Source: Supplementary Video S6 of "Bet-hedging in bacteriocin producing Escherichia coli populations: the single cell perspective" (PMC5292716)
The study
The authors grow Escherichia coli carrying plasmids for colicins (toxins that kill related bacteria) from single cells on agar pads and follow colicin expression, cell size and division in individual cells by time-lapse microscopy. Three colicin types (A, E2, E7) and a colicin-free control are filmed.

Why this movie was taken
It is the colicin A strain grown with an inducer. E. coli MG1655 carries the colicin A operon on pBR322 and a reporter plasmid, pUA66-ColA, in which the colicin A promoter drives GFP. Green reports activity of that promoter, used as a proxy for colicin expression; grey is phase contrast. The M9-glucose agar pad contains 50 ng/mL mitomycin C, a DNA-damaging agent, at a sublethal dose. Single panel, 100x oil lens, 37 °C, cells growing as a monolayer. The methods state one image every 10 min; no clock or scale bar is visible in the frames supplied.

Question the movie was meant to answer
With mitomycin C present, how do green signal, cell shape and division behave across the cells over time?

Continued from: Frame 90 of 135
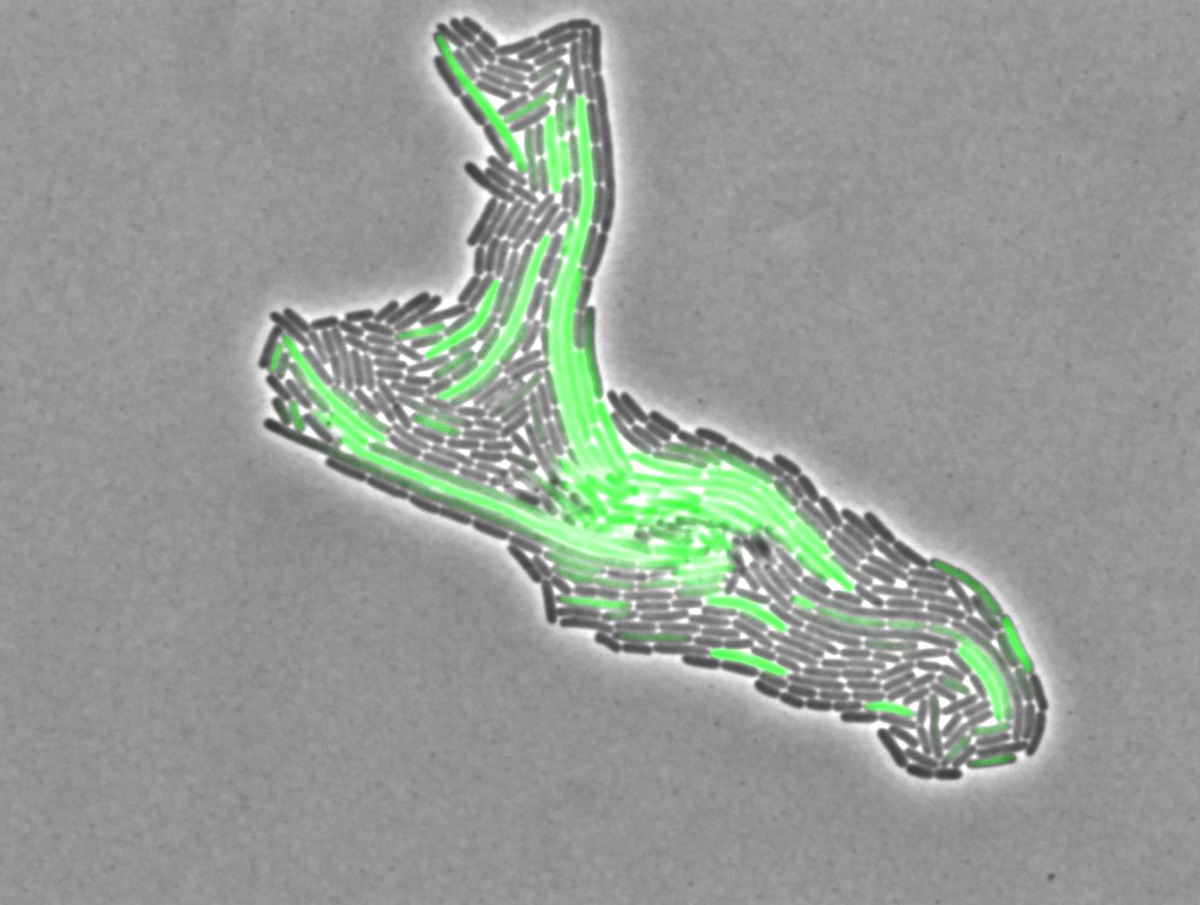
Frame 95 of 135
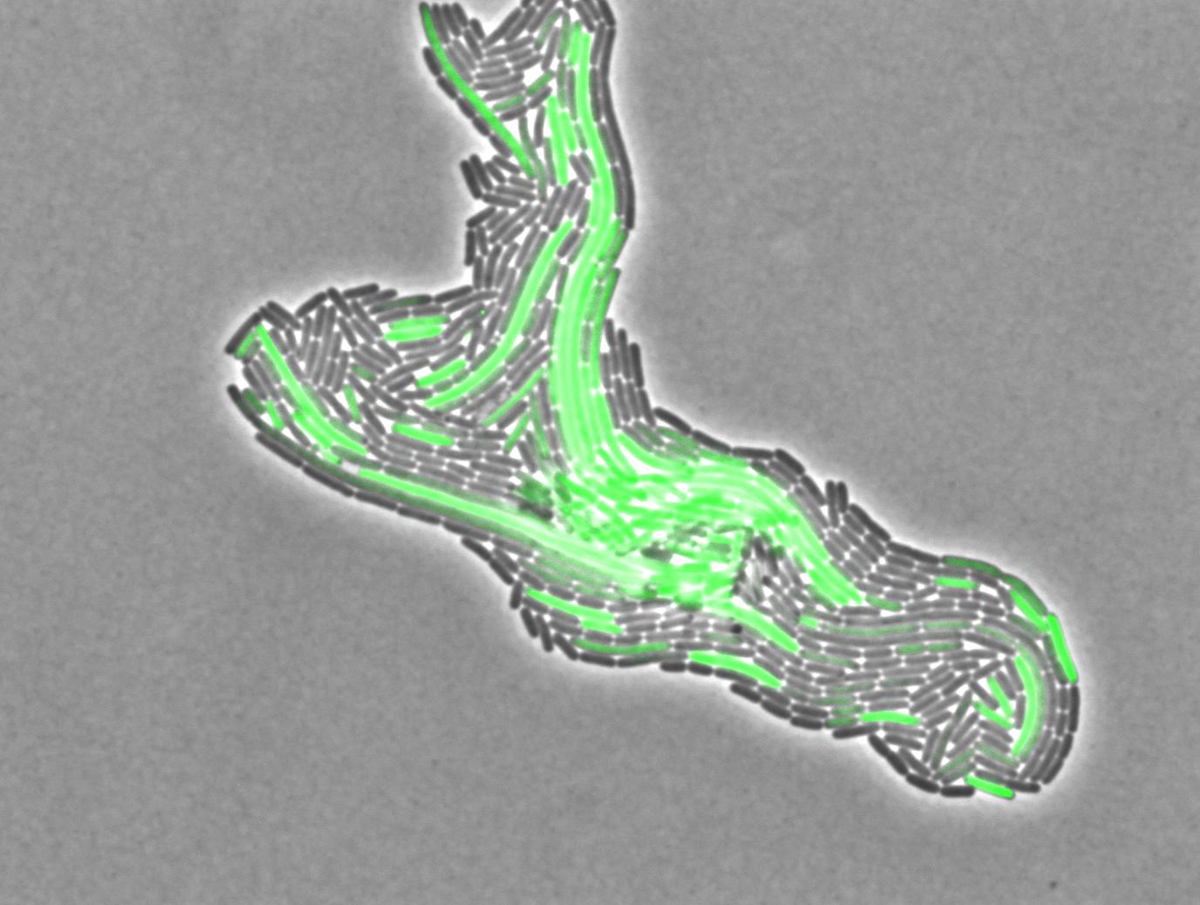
One filament at the notch between the neck and the left lobe has almost certainly lysed, the clearest sign so far of producer killing in this movie. This long, bright rod is intact through frame 93, but by frame 94 its body is gone, leaving faint fluorescent remnants that shrink to a speck by frame 95. Loss within one image is too fast for dilution, and bleaching should have dimmed its bright neighbours too. Lysis protein is the likely cause, though nothing reports it. Envelope rupture would let GFP, and presumably colicin A, escape, although colicin itself is not labelled. Neighbouring rods close into the space and stay intact, as expected if immunity protein protects these kin.

Short rods in the wedge and the lower-right end keep turning on: several go from weak to bright GFP over this interval. Many were already glowing before the rupture, so released contents did not start their induction. Most long filaments persist, so strong promoter activity does not lead promptly to lysis. Dim rods remain short and numerous, which suggests division continues outside the producers.

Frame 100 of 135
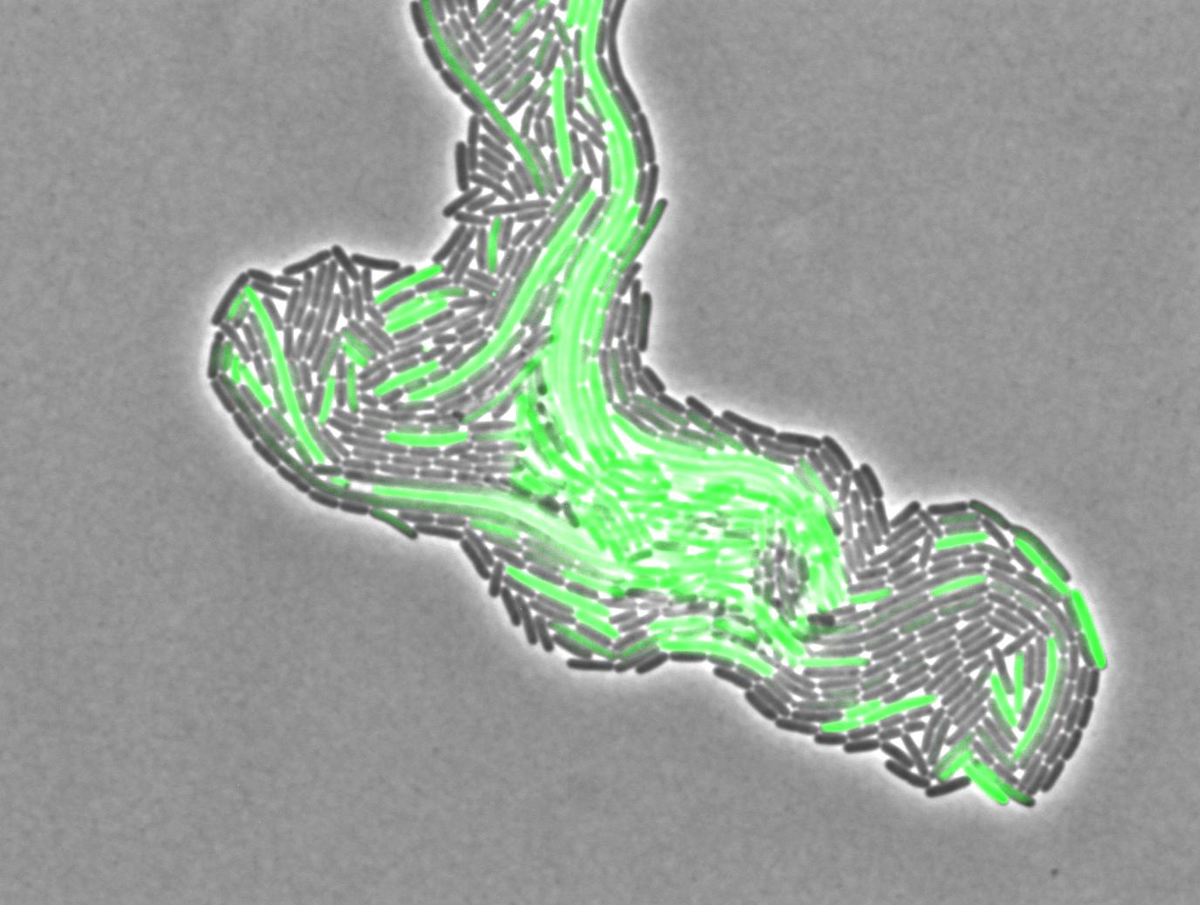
Recruitment into the SOS-like state continues, now mainly in short rods, while another producer is probably lost. Above the bright pair in the left lobe, a rod climbs from faint at frame 96 to bright by frames 99–100, another near the neck is weak at frame 99 and clear at frame 100, and rods in the left lobe and lower-right end also brighten. Some lie near the persistent lysis speck, but others are far from it. Colicin A forms membrane pores rather than cutting DNA, and these kin should be immune, so mitomycin damage is the likelier trigger.

In the neck, a short bright rod beside a glowing filament is intact at frame 97, leaves only a thin fluorescent edge at frame 98 and is gone at frame 99, with a dim neighbour in its place. Such abrupt loss next to unchanged bright cells fits lysis.

The upper-tip filament loses about two fifths of its GFP between frames 97 and 98 but stays long and phase-dark, and part of the signal returns by frame 100. That recovery argues against rupture; a focus change is likelier, on top of a slower decline since frame 90.

The central tangle expands, and the end of the main bundle bends around a darker, disordered patch, supporting continued buckling under growth pressure.

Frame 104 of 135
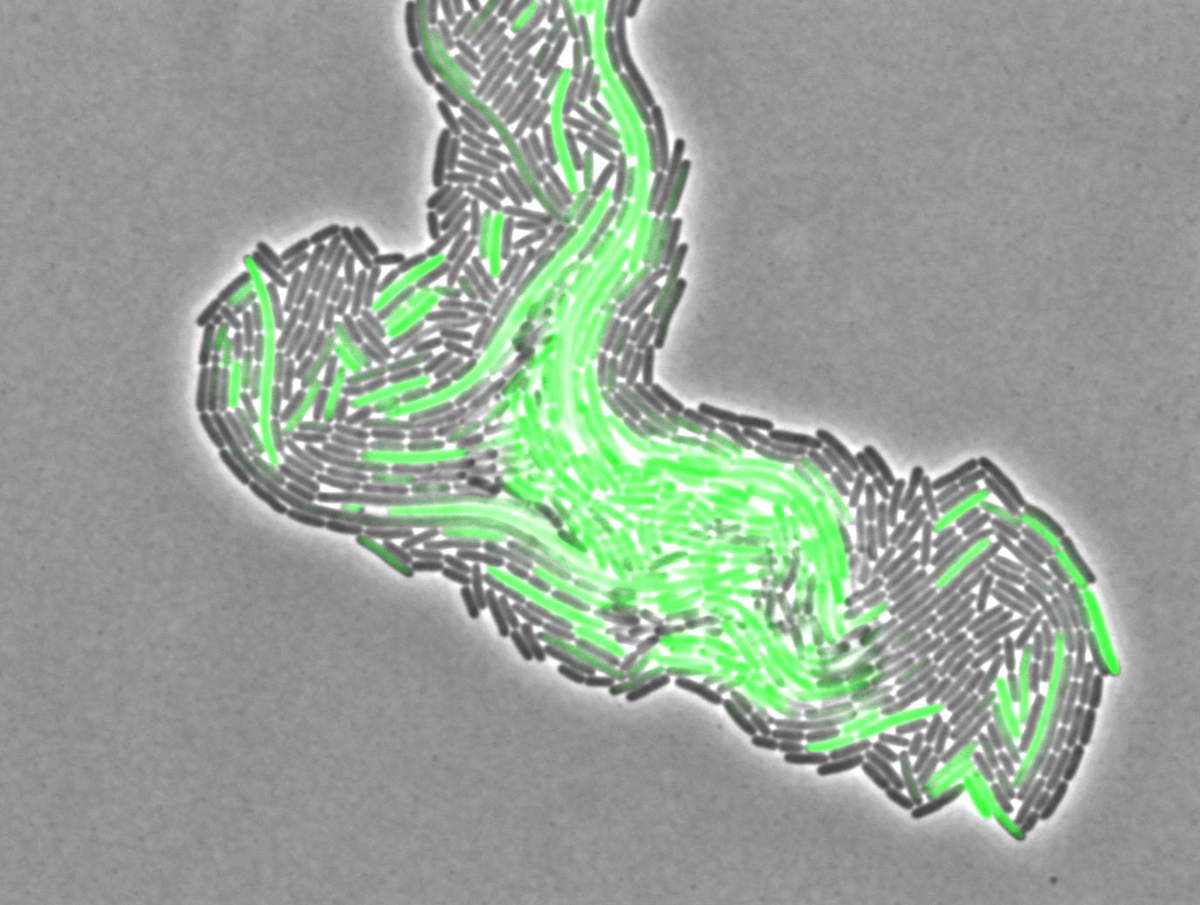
The producers' main activity now is growth they cannot accommodate: the tangle of bright cells swells further and spills around the bend of the main bundle into neighbouring rows of short rods. There, glowing rods and their dim neighbours become darker, blurred and crossed from frames 101–102 onward, as expected if cells are pushed into a second layer. Similar dark overlaps appear along the tangle's other edges, so buckling probably affects producers and bystanders alike. GFP is least reliable here, because stacked or out-of-focus cells can add or hide signal.

Induction continues more quietly elsewhere. Near the neck, a lone glowing rod becomes a close parallel pair, through either a neighbour's induction or sliding, and a lower-margin rod shows weak GFP by frame 101.

The long filament along the neck's outer edge dims again without breaking up, to roughly half of its level at frame 97. Reduced promoter output with dilution, leakage or bleaching could explain this slow part; it does not show septum-driven recovery. No new clear lysis is visible.

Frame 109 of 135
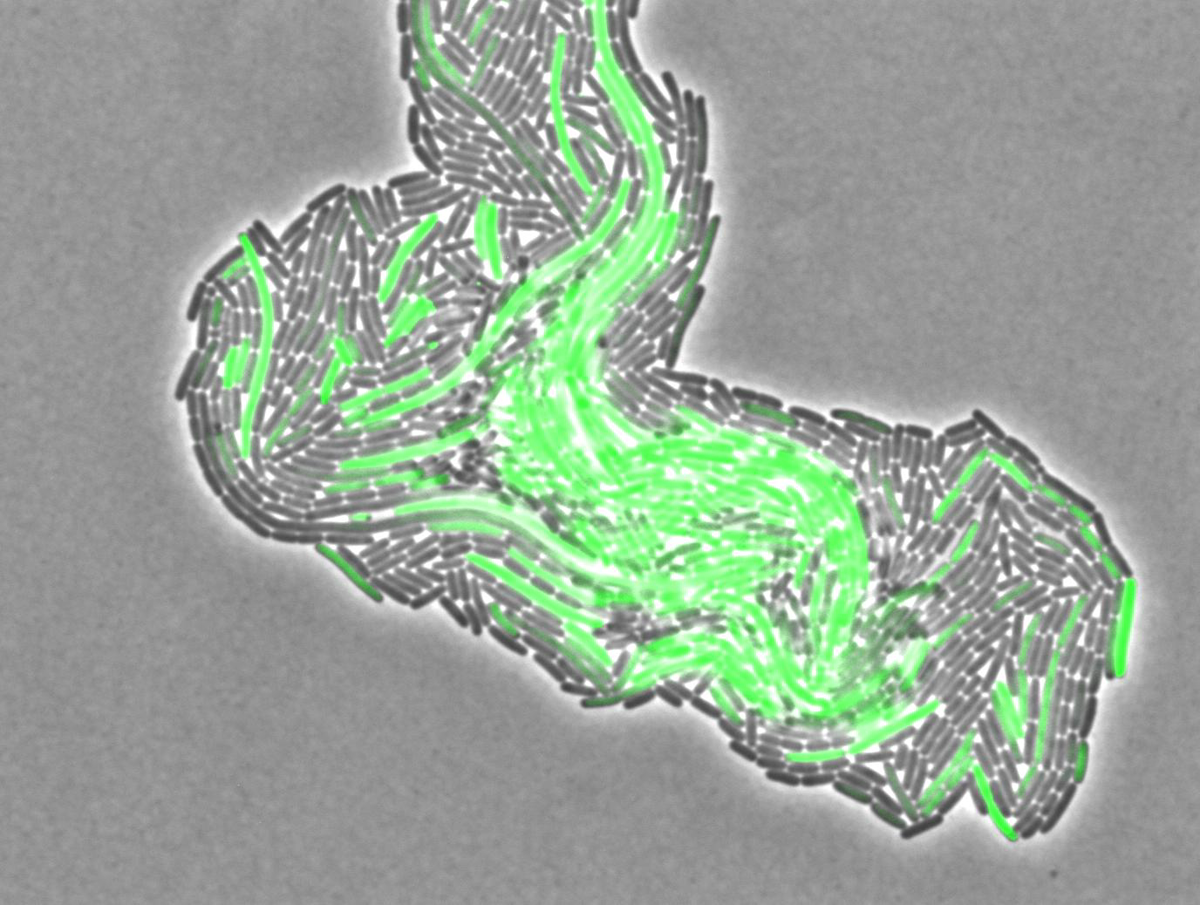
Some producers appear to be leaving the SOS-like state while others enter it, and at least one more is lost. In the lower-right end, a glowing rod inside the packed cells elongates at frame 105, then dims and resolves into at least two weaker rods by frames 106–108. The glowing track along the outer margin there also becomes shorter, fainter segments, although its terminal cell stays bright. Dimming together with division fits repair: LexA probably re-accumulates, SulA is degraded, FtsZ rings form again and growth dilutes the stable GFP.

At the notch in that end, the shorter of two bright side-by-side rods is present at frame 107 and gone at frame 108, while its partner is unchanged. This probably reflects lysis, although no remnant is visible. In the left lobe, a compact bright group loses its smooth rod outlines at frame 109, which suggests failing envelopes.

Meanwhile, dark rods along the upper and outer margins of the lower-right end gain faint GFP from about frames 106–107. In the neck, an isolated bright filament lengthens by roughly a third without a clear septum, so arrest persists there. The blurred patch beside the main bundle's end spreads, and hazy GFP appears within it, probably from stacked cells.

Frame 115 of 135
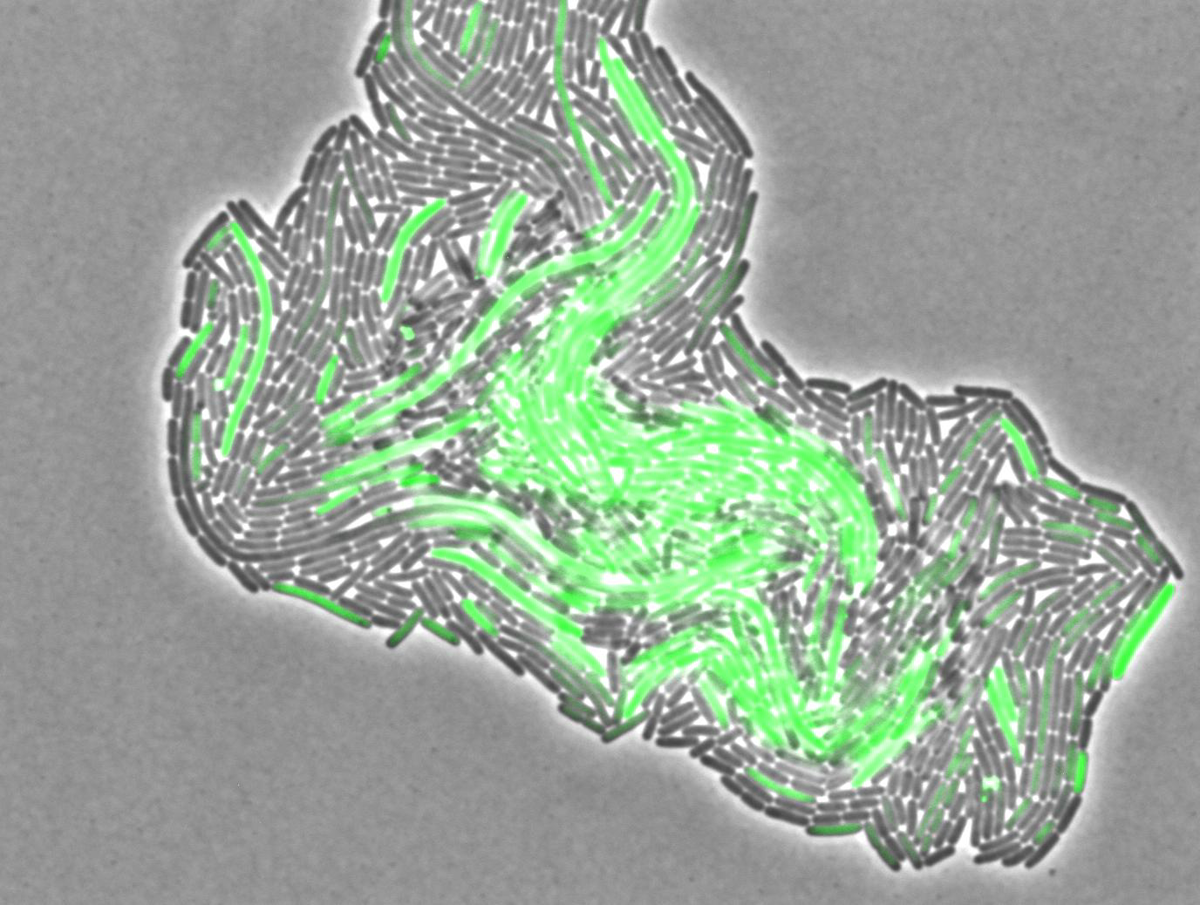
Lysis now recurs among the producers, mostly in short bright rods: at least four sites lose one within six images. In the left lobe, the compact group already misshapen at frame 109 is reduced by frame 110 to scattered, rounded fluorescent bodies. At the notch in the lower-right end, the surviving bright rod bulges at frame 110 and by frame 111 is an irregular remnant that persists. A short rod in the left lobe's interior turns ragged at frame 113 and is gone by frame 114, and near that lobe's margin one of a bright pair is replaced by a small bright remnant at frame 114. Swelling, rounding and collapse fit envelope failure, probably driven by lysis protein. Colicin A would presumably escape too, yet many neighbours remain intact, as expected for immune kin.

Most bright filaments survive, so similar GFP does not predict when a cell dies. Rods near the left-lobe remnants become dark and crossed, probably collapsing into the space and stacking. New dark overlaps in the lower-right end suggest continued buckling there. Meanwhile, a lower-margin rod brightens and lengthens by about a quarter.

Many glowing outlines within the tangle are short, although stacking prevents telling dividing producers from overlaid bystanders.

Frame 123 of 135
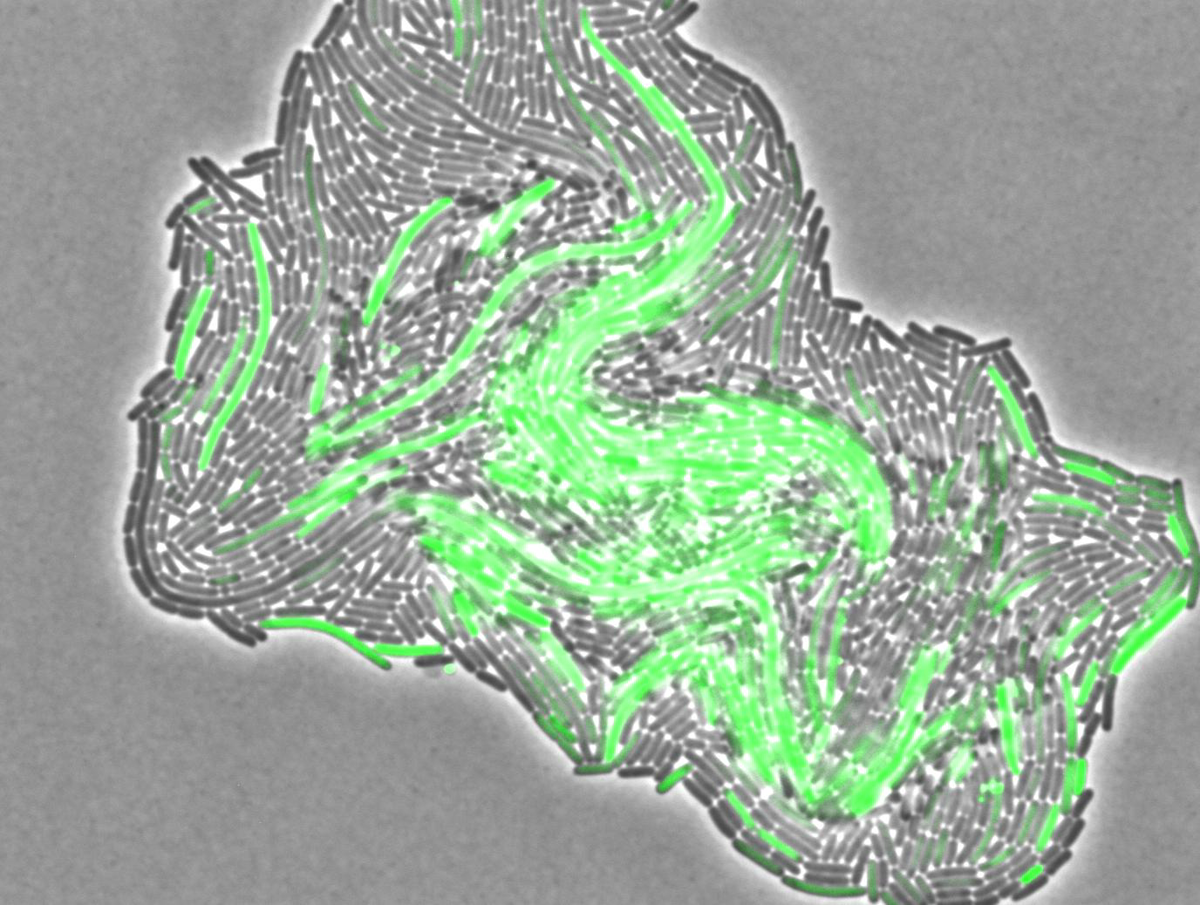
The crowded producers are increasingly growing out of the monolayer. Dim, crossed rods spread through the tangle's core, mottling its GFP, and a similar blurred patch enlarges inside the lower-right end. Both fit stacking under growth pressure, so patchy GFP here need not mean promoter shutdown.

At the tangle's lower-left edge, smooth glowing tracks become a ragged cluster between frames 116 and 119, and a bright gap opens beside them that later partly closes. A filament may have buckled or lysed; cell overlap prevents a choice. Lysis is clearer on the lower margin: a short bright rod at the colony's free edge is intact at frame 121, and at frame 122 only a small round GFP-bearing body and a pale one remain outside the rods. With nothing stacked over it, rupture is the best reading. The left-lobe remnants fade as leaked GFP disperses or degrades.

Producers elongate unevenly: the lower-margin filament lengthens by about a third, but the left lobe's longest barely changes, perhaps slowed by damage or toxin load. Several rods around the right tip and lower-right margin brighten, so induction continues there.

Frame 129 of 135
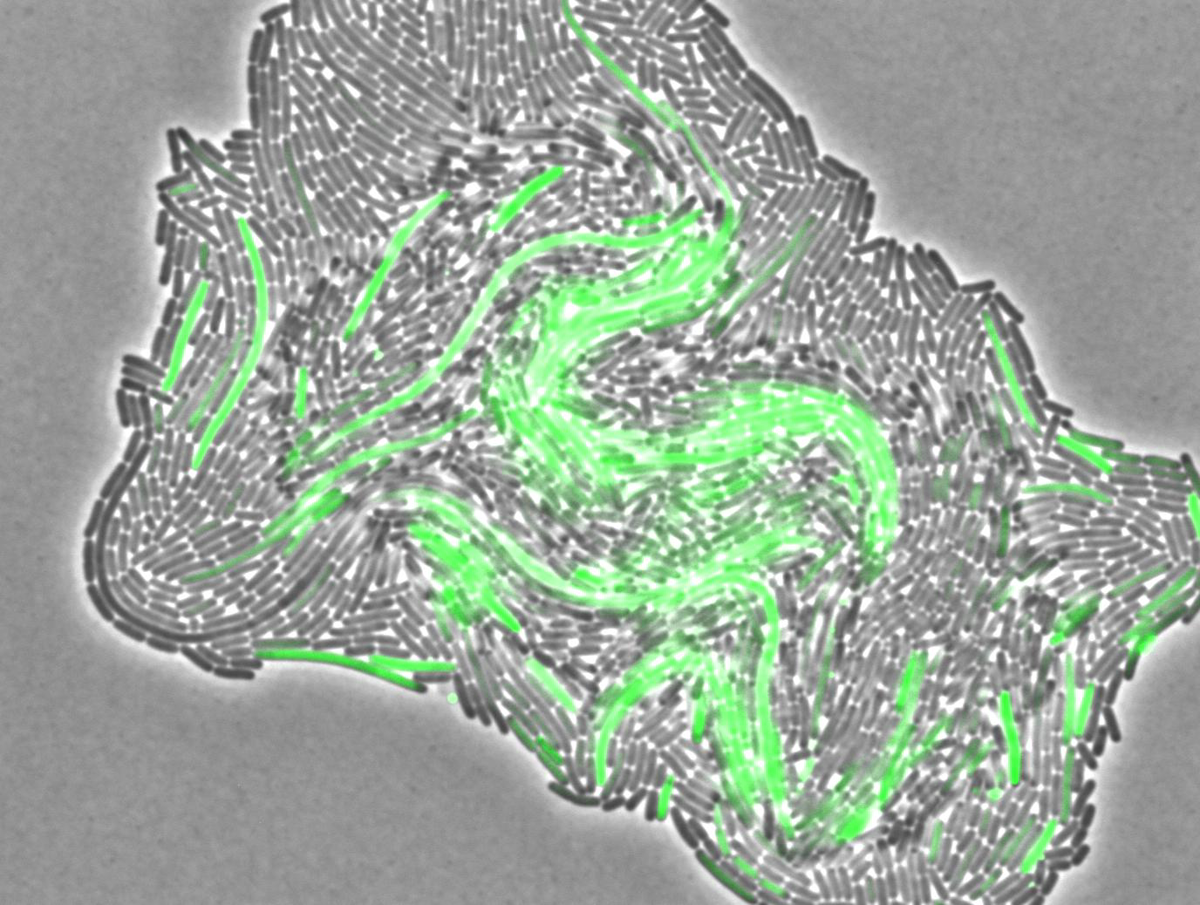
Much of the producer population appears to be losing reporter faster than it replaces it, while dim cells keep expanding the colony. In the tangle's core, nearly continuous GFP gives way over these frames to many short, weakly glowing or dark rods, while the bend of the main bundle stays bright. This fits LexA re-accumulating, division resuming and growth diluting GFP, but dim cells stacking over producers would look similar. Left-lobe filaments stay bright, so uniform bleaching is not enough.

The long glowing line in the neck is two filaments that overlap side by side near their ends, and they now part ways. The inner one thins and loses roughly two fifths of its GFP between frames 126 and 129, while the outer one dims much less. That is too fast for dilution by growth, and the difference makes a shared focus shift insufficient; leakage through a damaged envelope, or neighbours stacking over it, is likelier.

Arrest persists elsewhere. The outer lower-margin filament lengthens by about a quarter without a clear septum, but a bright short rod farther along that margin pivots outward and barely grows, so strong GFP does not ensure filamentation. The round remnant persists, and I see no new unambiguous lysis.

